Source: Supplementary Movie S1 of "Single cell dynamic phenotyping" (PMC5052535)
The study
The authors develop a workflow for imaging live cultured cancer cells in 96-well plates, tracking single cells automatically, and filtering the tracks by a score for aberrant tracking. They test it on assays such as cell motility, protein translocation and cell division.

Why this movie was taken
It belongs to the motility and benchmarking part, where a biologist judged tracks by eye from such movies. It shows one field of PC3 cells (human prostate cancer line). Grey is the nuclear stain DRAQ5 (far-red channel). Red outlines are the nuclei as segmented by the Harmony software; red dots are their XY locations. The opening frame instead carries a red ID number for each tracked cell and is displayed more dimly. No treatment is stated for this field. Widefield fluorescence, 20x objective, one image per minute in a 30 min series; motility analysis used minutes 6 to 30, but whether the movie covers exactly that span is not stated. The file repeats some frames. No clock or scale bar.

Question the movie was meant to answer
How well do the outlines and dots follow each nucleus over time, and how do the nuclei move and change shape?

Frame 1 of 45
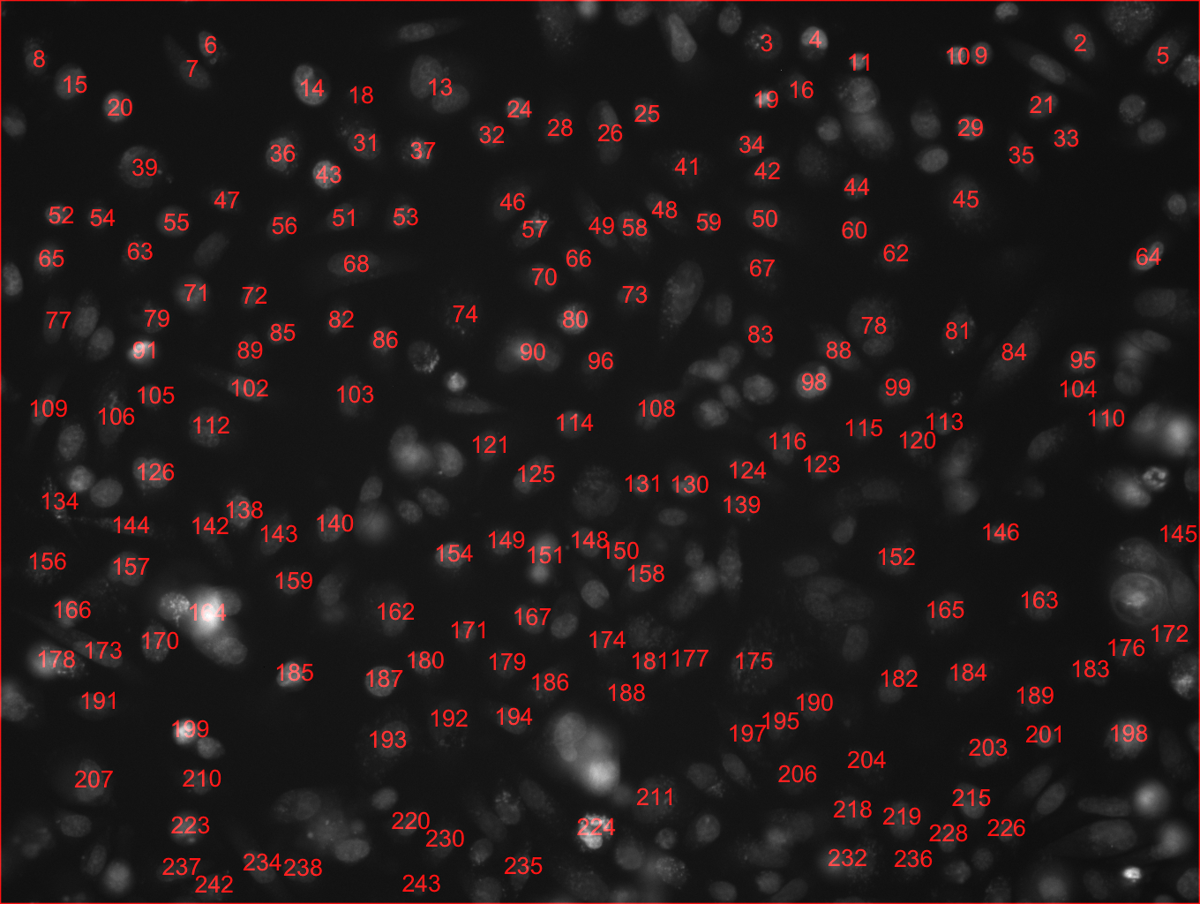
These are PC3 cells, an aneuploid line derived from a prostate cancer metastasis, growing as a loosely spread layer. DRAQ5 binds their DNA, so each nucleus stands in for a cell whose cytoplasm is largely unseen. Known from other work, PC3 cells crawl by actin-driven protrusion, adhesion and actomyosin contraction, and the nucleus is pulled along and deformed by the cytoskeleton. The experiment asks whether minute-by-minute outlines can follow that movement faithfully enough to measure motility cell by cell.

The population is mixed at the outset. Most cells have dim oval nuclei, as expected of flattened interphase cells, while some nuclei are elongated, probably in stretched cells. Nuclear size varies widely, consistent with differing DNA content and spreading. A few nuclei are small and bright (near 91 and 199), so their chromatin is compact; mitosis or death could explain this, and one frame cannot decide. Cell 224 has coarse, clumped chromatin, raising the same question. Around 164, overlapping nuclei merge into a blurred bright mass, probably cells piled above the focal plane, where separating individuals will be hardest.

Numbers mark the tracked cells; many visible nuclei carry none, so the tracks sample only part of the population. Movement cannot yet be judged.

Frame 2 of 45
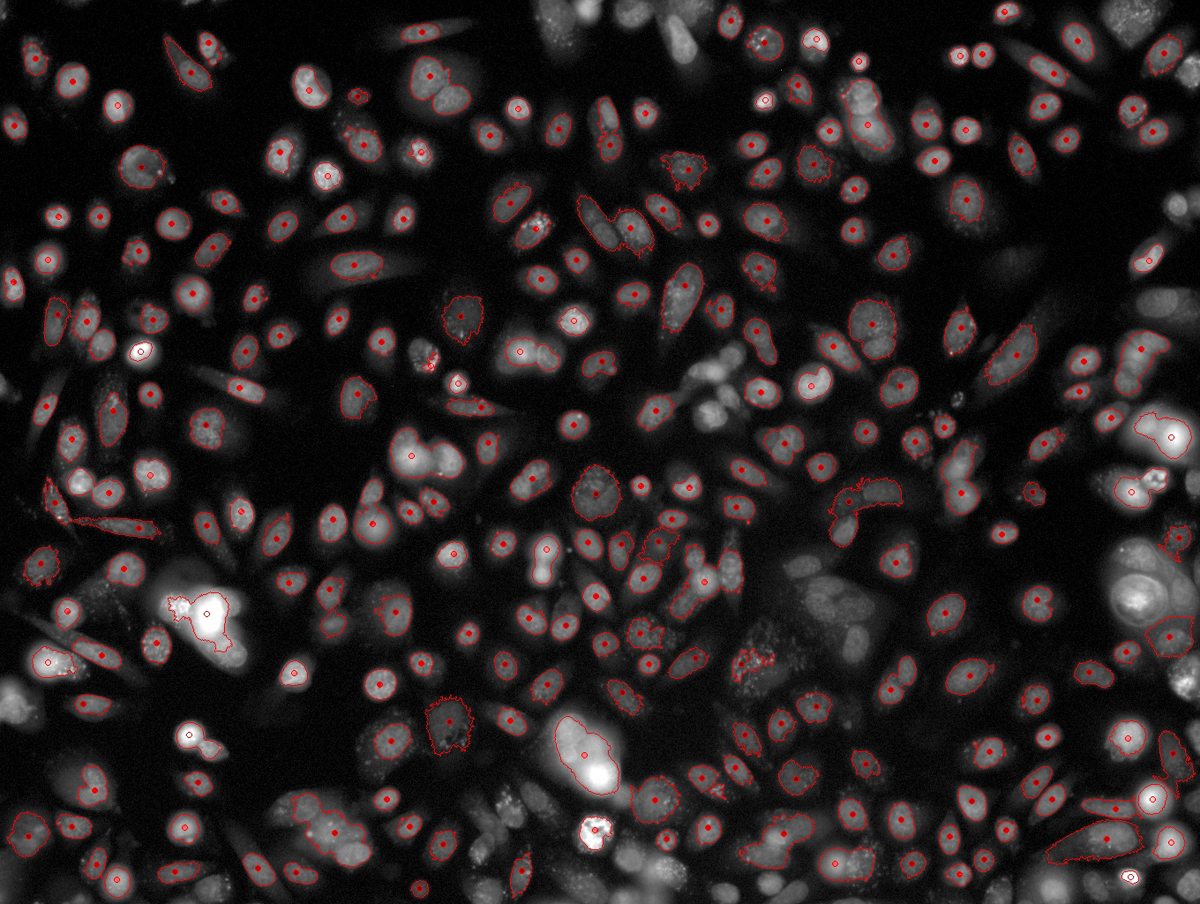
The cells sit almost where their ID numbers were: nearly all nuclei are offset together by less than a tenth of a nuclear width, so plate or stage movement outweighs crawling here. Only a few, such as 146 and 185, are displaced on their own, by about a further tenth of a nuclear width. The brighter display, not biology, explains the apparent gain in DRAQ5 signal. It also makes the cytoplasm less hidden: many nuclei now have a faint halo of cell body, probably the leaky cytosolic DRAQ5 signal described in other cells (PMC6339324), and some show puncta, perhaps dye taken into vesicles.

Nuclear shape is more irregular than it first seemed. Cell 163 has a deeply notched nucleus, 116 looks lobed, and 13 appears to hold two nuclei in one cell body, perhaps after failed cytokinesis. Near 172, a round, ringed body sits within a cluster, possibly one cell engulfed by another.

Outlines fit isolated oval nuclei well, and include many that had no number. They fuse touching nuclei, as at 182 and 164, turn ragged on dim, granular cells such as 175, and miss the dim cluster left of 165.

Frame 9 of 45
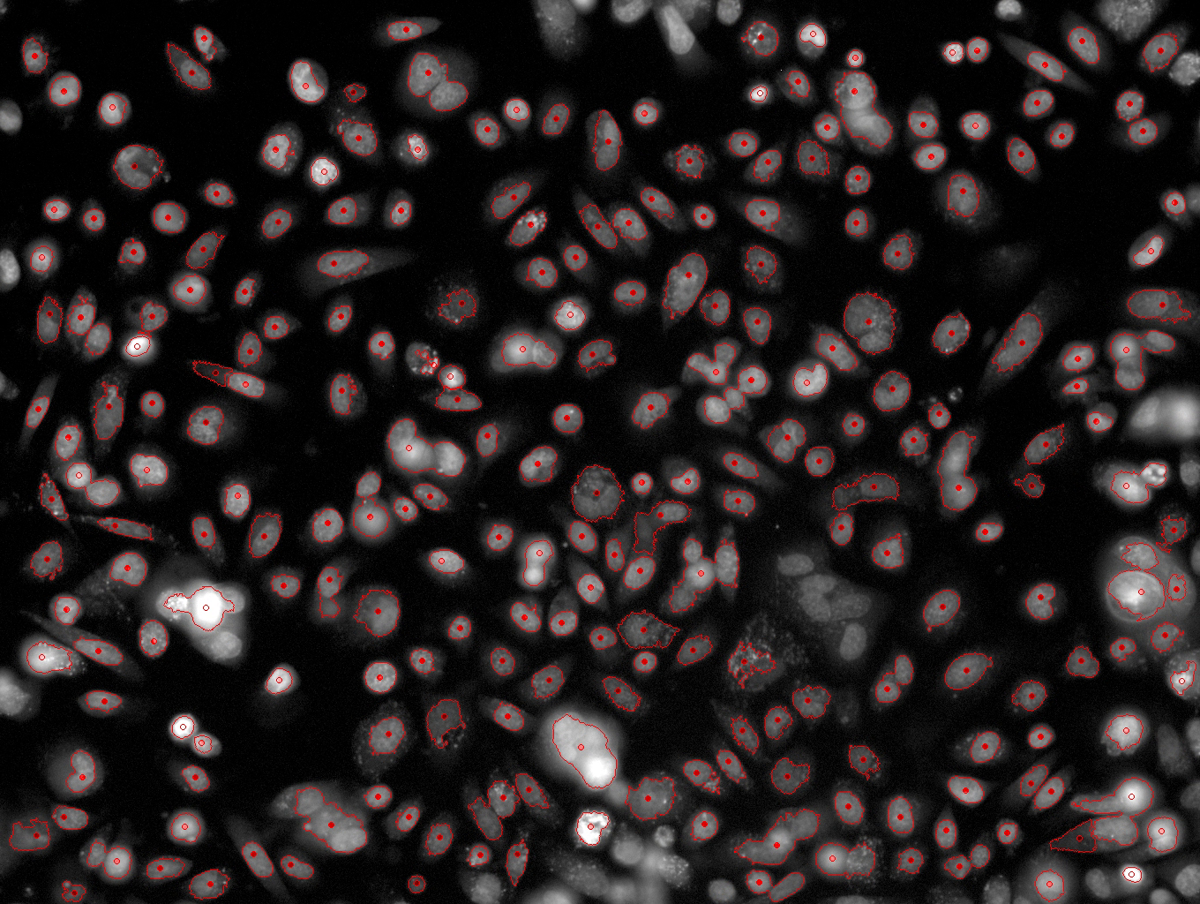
The cells are crawling, slowly and each on its own course. The largest part of what the eye sees is shared: the whole field slides toward the upper left by about a sixth of a nuclear diameter, probably plate or stage movement. Beyond it, a typical nucleus moves only about an eighth of a diameter, but a few go much further. Nucleus 146, alone in the gap below and left of the blurred bright mass at the right edge, slides sideways by about half a diameter. The bright nucleus 185, below and right of the left-hand bright mass, goes down and left, against the shared drift, and rounds its corners. A faint fan of its cell body lies ahead of it, so the nucleus is probably being drawn toward a leading protrusion.

The bean-shaped nucleus 183, southeast of notched 163, has shortened into a compact, three-cornered form, so its envelope is pliable; 163 keeps its notch. The ringed body stays inside its host, consistent with engulfment. No nucleus visibly splits, and the compact bright ones remain compact, so whether they are mitotic or dying stays open.

On granular cells, outlines jump between puncta and the whole body, and elsewhere they absorb then release neighbours. Those centroid jumps are not migration.

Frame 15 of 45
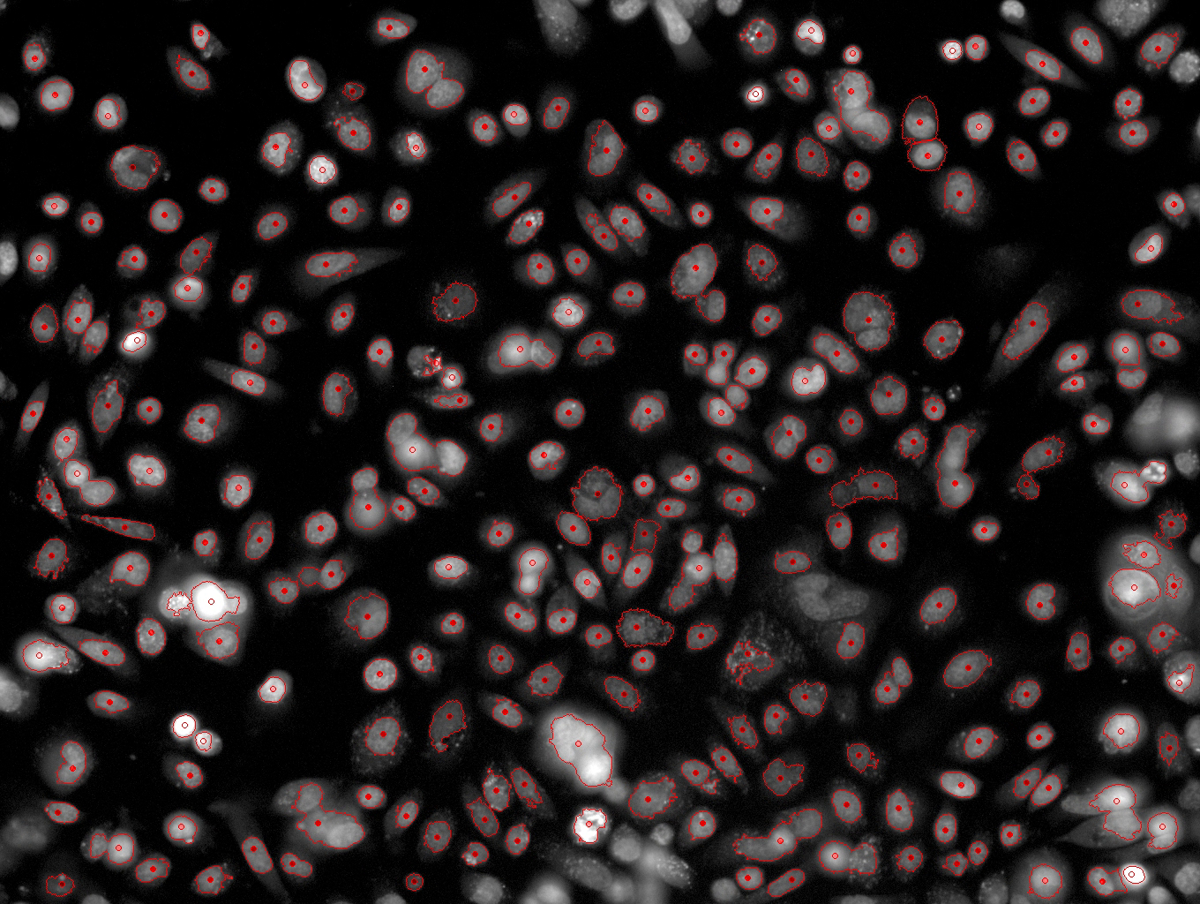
The cells keep crawling individually, and several change nuclear shape as they move. In the upper centre, a long tilted nucleus advances up and to the right while its lower end draws in, leaving it shorter and touching a small neighbour. This fits a cell retracting its rear, with myosin contraction probably pushing or pulling the nucleus forward.

Above the bright mass at left, a spindle-like nucleus shortens progressively into a small round one. Probably the cell released its stretch, though nuclear tilting would look similar. The large dim nucleus to the right of that mass moves leftward, while the bright nucleus below and right of the mass moves downward, so shared drift cannot explain both.

The compact bright pair neither divides nor fragments visibly, leaving its state unresolved.

Outlines now pick up two nuclei in the previously missed dim cluster and separate more nuclei in the small central cluster, which is better detection rather than division. The companion in the compact pair loses and regains its outline, breaking detection without leaving.

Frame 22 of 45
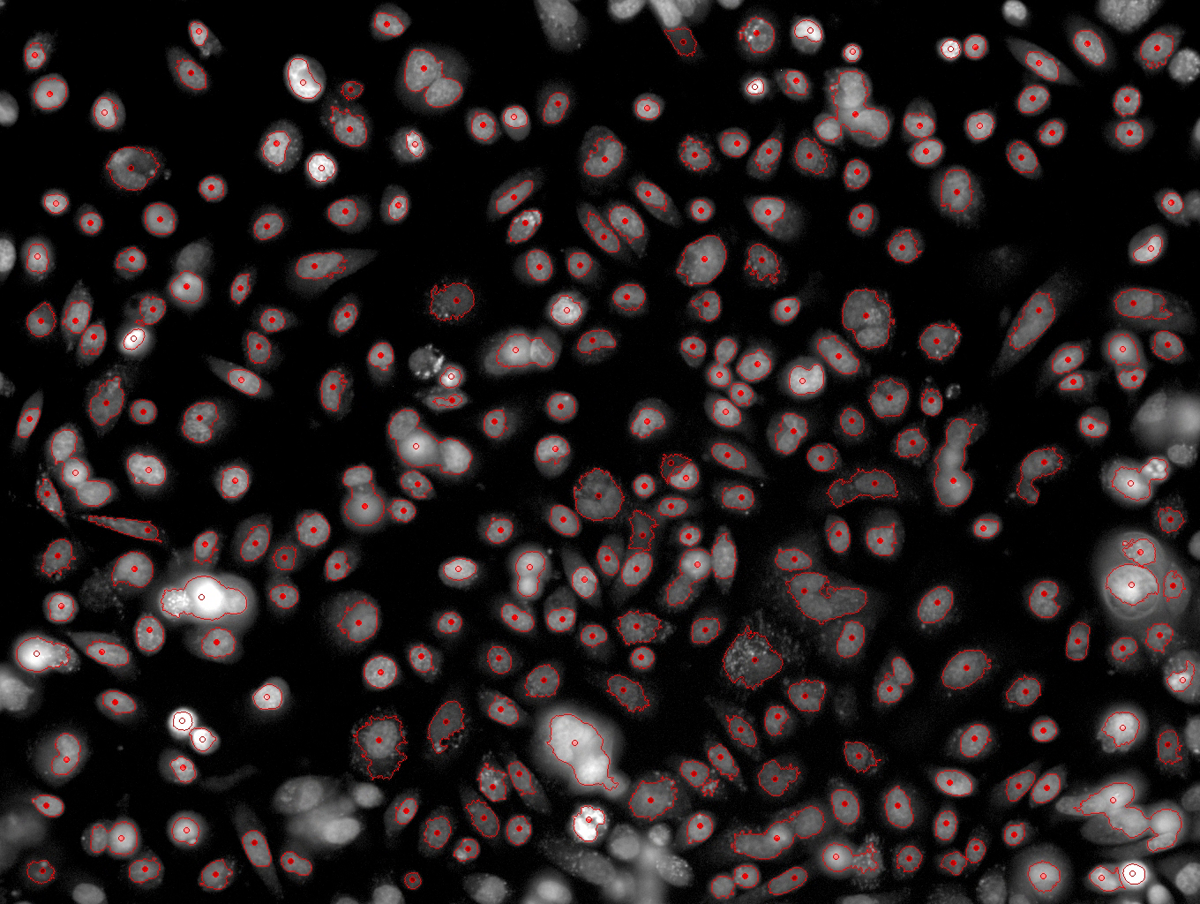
The crawling cells now show clearer polarity, with cell bodies and nuclei moving together. The tailed cell in the upper left pulls in its long trailing end as its nucleus shifts toward the opposite, blunt side, supporting myosin-driven rear retraction. Near the upper centre, a small nucleus moves up and to the right, against the shared drift, toward a faint tapered extension of its own cell body that is probably a leading protrusion.

Right of the left-hand bright mass, a dim nucleus leaves the neighbour it touched and travels up and left until it sits above another cell, while the former neighbour edges the other way. They probably slid apart through ordinary crawling; separation alone is no evidence of division. The tilted nucleus seen shortening earlier has now cleared its small neighbour. The compact bright pair still shows no division, but its two members are becoming alike: the dimmer, oval companion brightens by about 40% until it nears saturation and looks rounder. Chromatin condensation, rounding up or extra dye entering the cell could each do this.

Outlines follow these separations well, but drop the blurred lower-left cluster and still alternate between nucleus and puncta in the granular cell nearby.

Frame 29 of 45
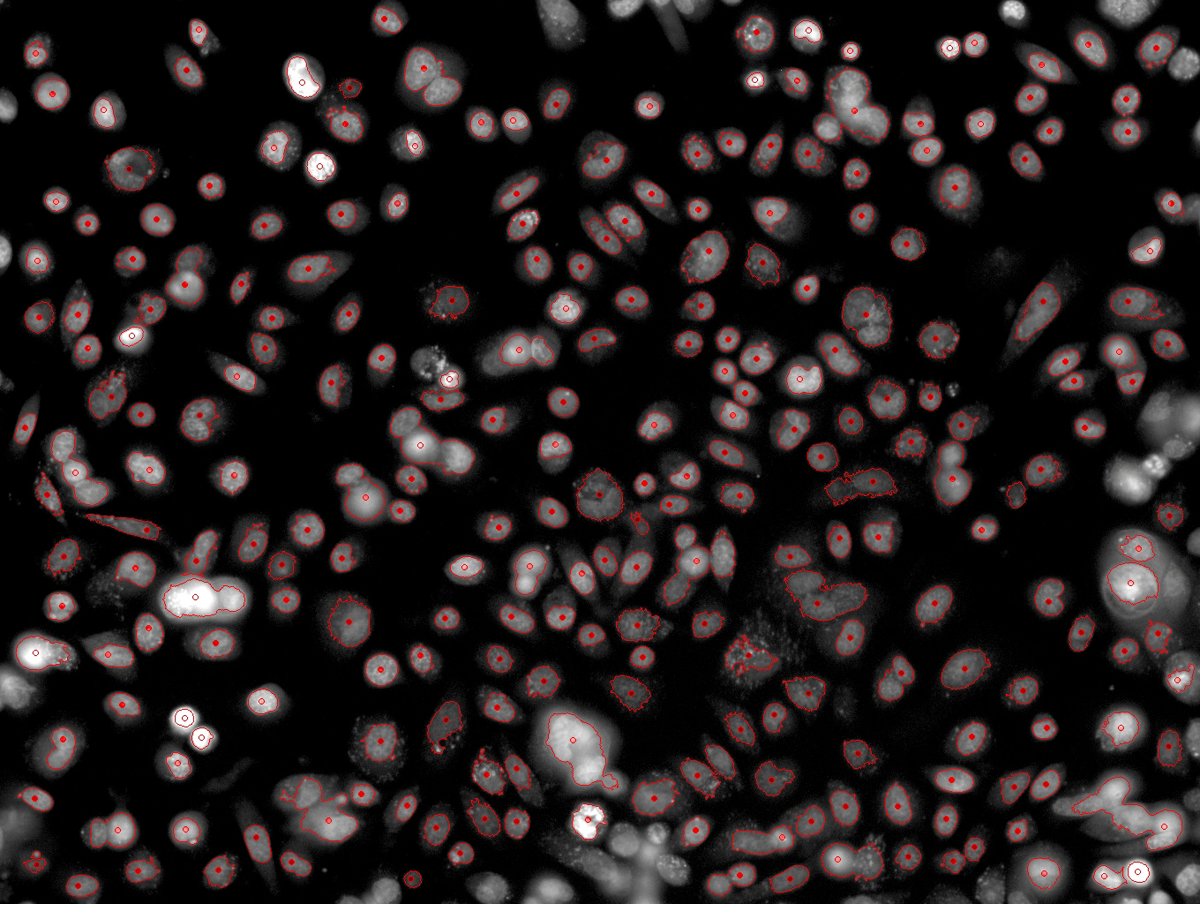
The crawling cells now carry through the polarity seen earlier. The small nucleus that was heading toward its cell's faint extension has moved further up and to the right into that region and become rounder, which strengthens the case for a leading protrusion. The tailed cell in the upper left keeps shortening its rear, and a triangular cell beside a bright neighbour at the left edge does the same as its nucleus advances right. Both fit continued myosin-driven retraction, though myosin itself is unseen.

In the left-hand bright mass, the central body extends over the granular lobe until its speckles fade into the glare, probably because stacked cells shift, not because chromatin changes. The compact pair still neither divides nor fragments, so brief anaphase is unlikely; arrest or death remain possible, though the display is now too saturated to show their chromatin. Near the right edge, the small companion of a bright blurred cell holds its DNA in several bright clumps that have kept their form throughout, probably an apoptotic body.

Outlines recover the blurred lower-left cluster but lose that bright cell and its companion. One nucleus's outline briefly swallows a granular neighbour, displacing its centroid without migration.

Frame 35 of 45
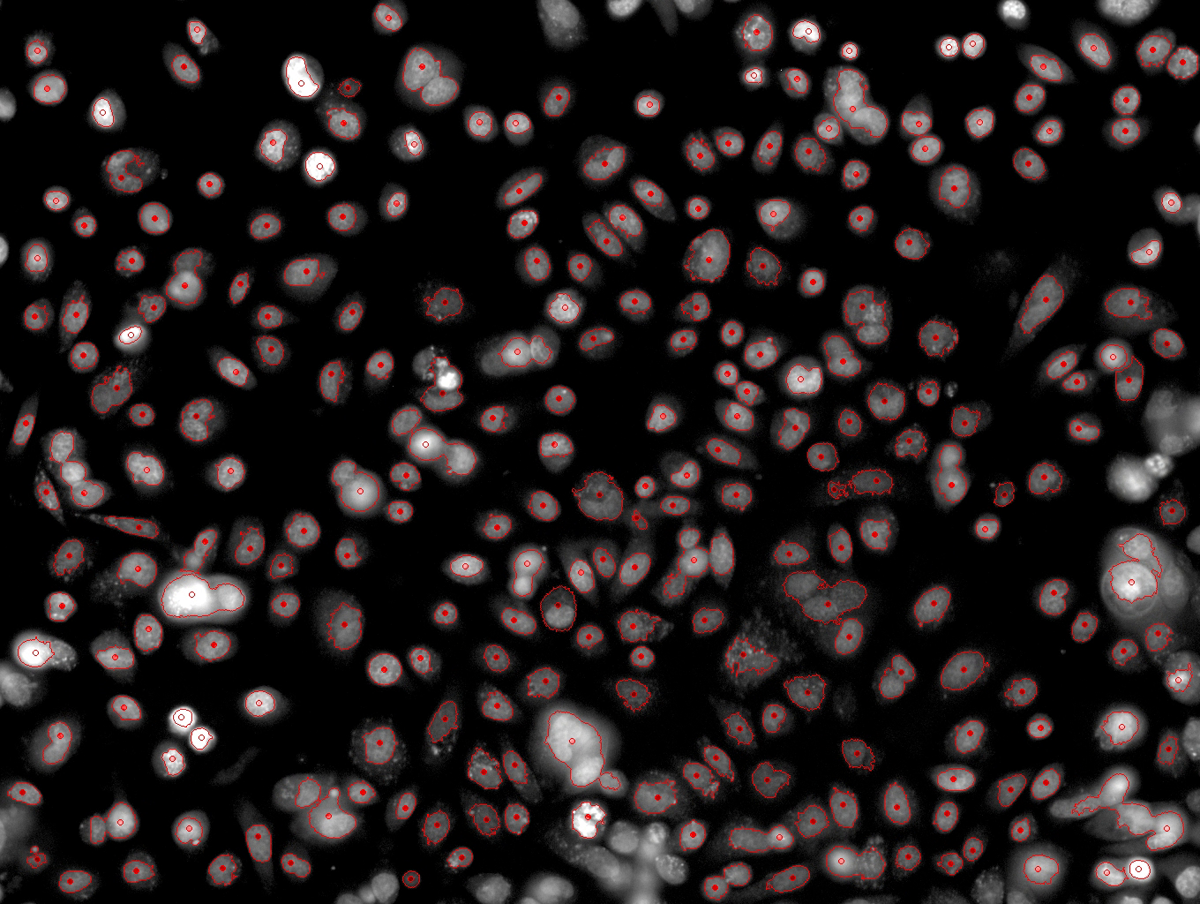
The crawling cells go on shortening their rears, and two have nearly finished. The tailed cell in the upper left has drawn most of its tapered end into a rounder body, and the triangular cell beside the bright left-edge neighbour has lost its pointed corner. Rear adhesions have probably released under actomyosin tension. Near the right edge, the upper of two touching nuclei slides left while the lower cell keeps its stretched body beside it, a separation without division. The shared drift has almost stopped, and individual crawling has also slowed, to little more than half its pace at the start.

In the left-hand bright mass the central body still lies over the granular lobe, whose speckles stay faint. The compact pair has not divided, and a third nucleus, 210, has crept up beside it while brightening steadily. Its integrated DRAQ5 signal rises more than its area shrinks, so extra dye entry is likelier than compaction alone. Nuclei along the upper edge brighten together as well, which suggests that dye uptake depends on place, not on each cell's fate.

Two overlapping clusters lose outlines and regain them while their nuclei remain. Around one granular cell, the outline temporarily expands over cytoplasmic puncta, inflating apparent nuclear area though the nucleus itself barely changes.

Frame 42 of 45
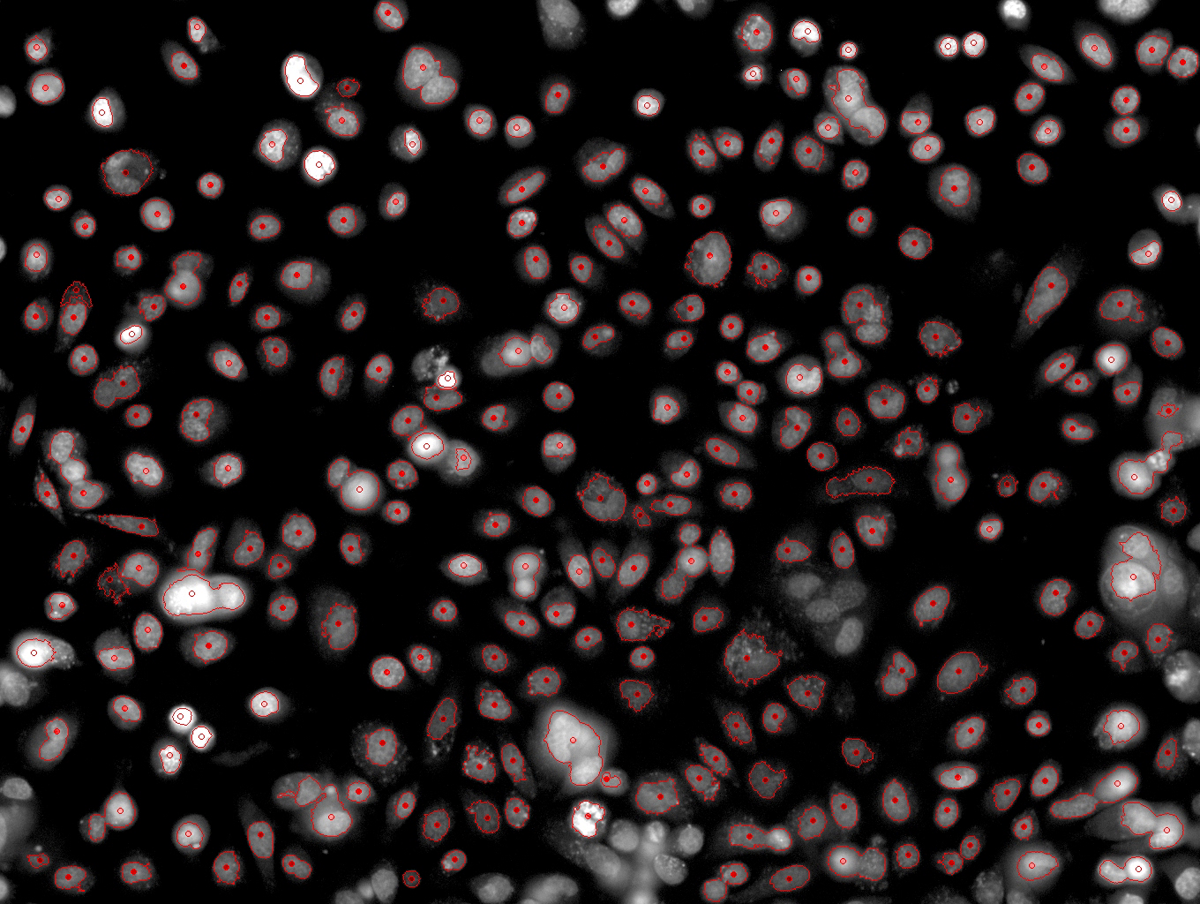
The cells continue to crawl one by one, with no wave of collective movement. The large spindle-shaped cell at the upper right advances up and to the right along its long axis, its nucleus and tapered rear moving the same way, as expected when front adhesion and rear contraction are coordinated. Near the right edge, the lower of the two nuclei that had been touching now rounds up and moves away, so the gap widens. Release of a stretched cell body probably explains both changes, and no chromosome separation is visible. The compact bright pair is still intact.

Several apparent jumps are not movement. Beside the left-hand bright mass, the outline first joins a nucleus to neighbouring puncta, then makes the puncta a separate "cell". A spread granular cell's outline swells and returns while its nucleus stays put, and the dim cluster right of centre loses its outlines although its nuclei remain visible. Filtering must remove such tracks before speed can report motility.

